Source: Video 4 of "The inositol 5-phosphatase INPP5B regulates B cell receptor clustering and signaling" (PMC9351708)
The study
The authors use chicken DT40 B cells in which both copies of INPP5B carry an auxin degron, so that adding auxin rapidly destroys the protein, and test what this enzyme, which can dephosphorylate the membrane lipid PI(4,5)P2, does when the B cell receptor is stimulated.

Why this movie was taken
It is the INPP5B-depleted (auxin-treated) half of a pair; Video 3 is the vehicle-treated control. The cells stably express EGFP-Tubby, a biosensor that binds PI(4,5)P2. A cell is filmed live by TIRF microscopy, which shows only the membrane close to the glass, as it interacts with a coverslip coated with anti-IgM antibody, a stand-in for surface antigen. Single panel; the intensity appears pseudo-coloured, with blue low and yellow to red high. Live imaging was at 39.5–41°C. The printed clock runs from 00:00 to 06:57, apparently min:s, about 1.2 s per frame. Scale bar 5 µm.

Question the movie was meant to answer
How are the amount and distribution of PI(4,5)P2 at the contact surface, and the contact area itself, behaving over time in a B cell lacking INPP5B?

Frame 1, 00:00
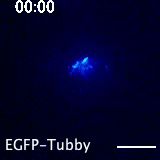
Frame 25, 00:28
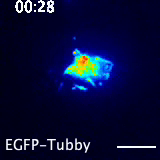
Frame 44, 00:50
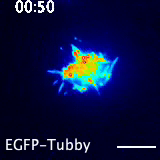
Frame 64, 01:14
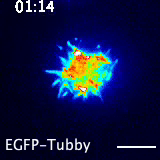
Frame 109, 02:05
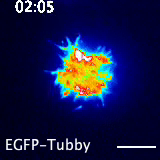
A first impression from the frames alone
The lasting PI(4,5)P2-reporter peaks sit where the cell first touched down, as if the contact keeps a memory of its landing sites. The frames show a ridge at first contact (00:00), a small detached foothold above the core (from about 00:11) and a detached foothold below it (from about 00:11 to 00:35). By 01:00 to 01:22 the display-maximum patches appear at nearly these places: the left arm of the upper patch on the upper foothold, the right arm near the first ridge, and the lower patch on the lower foothold, within roughly 1 µm by eye. Relative peaks are still close to the upper and lower sites at 06:57, although the sheet has grown well past them. Several other early contacts, such as the left spike, left no lasting patch. The notes report recurrence but do not link the patches to the earliest footholds. Inference: the first receptor-anchored sites may recruit lipid kinase activity or ER contacts, or may pin membrane folds that never flatten. With INPP5B absent, an early local lipid excess might persist instead of being erased.

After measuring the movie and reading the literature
Lipid bright spots only partly match landing sites
In one B cell lacking INPP5B, bright spots of a PI(4,5)P2 reporter persist near 3 of 9 early touchdown points, but the touchdown points taken together predict the later spots no better than chance, and the paper already reports that foci formed at first contact persist.

The tests the claim needs came out against it or could not be run. Many cells and a plain membrane marker are not available, and with this one depleted cell the early footholds as a group do not predict the later PI(4,5)P2-reporter peaks. Distance to the nearest strong peak is no shorter than for points at equal distance from the edge (p 0.10-0.63 in six windows), and a rotation test with peripheral footholds gives p 0.20-0.63. Foothold brightness gives p 0.33-0.70. A first rotation test had given p 0.007 early on, but it counted pixels of the initial core; removing them removed the effect.

What is seen is narrower. Three of nine listed sites (upper foothold, lower foothold, first ridge) lie next to lasting peaks: by frame 65 about 0.3 µm, 0.4 µm and at the ridge, later within 1.4 µm. Randomly placed points are typically 0.8-1.7 µm from a peak, so this is modest, and these sites were picked because peaks were there. Right-hand footholds keep no lasting patch, and the left one is 0.8-2.2 µm from a strong peak. The lower patch moves about 0.6 µm.

There is a diffuse trend: membrane that landed earlier is brighter later, also after correcting for edge distance, and it fades with time (rho -0.48 to -0.11). In the vehicle cell the corrected trend is weak from the start (-0.17, then near zero). One cell of each kind does not make this a treatment effect.

Some site-keeping also occurs with INPP5B present. The vehicle cell's first foothold keeps a peak within 0.46-0.75 µm in 8 of 9 windows, and a second stays near one, while its ten footholds as a group are at chance (p 0.36-0.88, five windows). In LifeAct, one depleted cell keeps some peaks near its first contacts but its brightest is elsewhere; two vehicle cells lose theirs.

The authors already state that foci formed at initial contact persist longer without INPP5B. Fig. 4A circles the upper and lower patches of this very cell and Fig. 4B quantifies 30 foci. Figs 6 and S4 show persistent F-actin foci. The remaining novelty is matching foci to individual footholds, and it fails here.

Cause is untested. Folds, close apposition, slow lipid turnover, or the tubby domain's preference for E-Syt3-rich ER-membrane junctions in CHO cells could all contribute. Kinase recruitment is speculation.

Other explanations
(1) Membrane folds or tight apposition brighten any membrane probe in TIRF. For: ridge-like early contacts; persistent F-actin foci in depleted cells. Against: no measurement available, as there is no plain membrane marker. About 45% as a contributor, compatible with the best explanation.
(2) Tubby bias to ER-PM junctions (PMC10445746). For: clusters and slowed mobility in CHO cells. Against: untested in DT40; patches here are micrometre-sized. About 20% as a contributor.
(3) True foothold memory, raised by INPP5B loss. For: 3 of 9 sites. Against: group tests at chance; vehicle first foothold (90,61) also keeps a peak within 0.46-0.75 µm in 8 of 9 windows. About 4%.
(4) Display artefact. Saturation exaggerates the patches, but ranks persist. Below 5%.

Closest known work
PMC9351708 (source, opened): same cell and foci, origin 'upon initial contact', longer persistence; all that is left as new is the foothold-by-foothold match, which fails the group test here. PMC10445746 (opened, passages): tubbyCT clusters with E-Syt3 in CHO cells by TIRF, with slowed recovery; similar probe, no landing sites. PMC6162341 (abstract only): PI(4,5)P2 and actin fall at the CTL synapse within 2 min; no site memory. PMC10036606 and PMC5821895 (abstracts only): early T cell contacts are microvillar; no lipid persistence in the abstracts.

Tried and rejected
Drift and duplicate frames as the cause of the match. Foothold brightness against edge-matched points: not significant. Distance to peaks against edge-matched points: not significant. Rotation test, first version significant up to frame 100 (crashed on the post-drop window), then rejected because with peripheral footholds only it is not. Three-site test: circular. Absence in vehicle: rejected, two footholds there keep peaks. The end of the a check printout was cut, so V3's last window and its peripheral rotation test were not seen. Not possible here: many cells, membrane marker, labelled PIP5K.

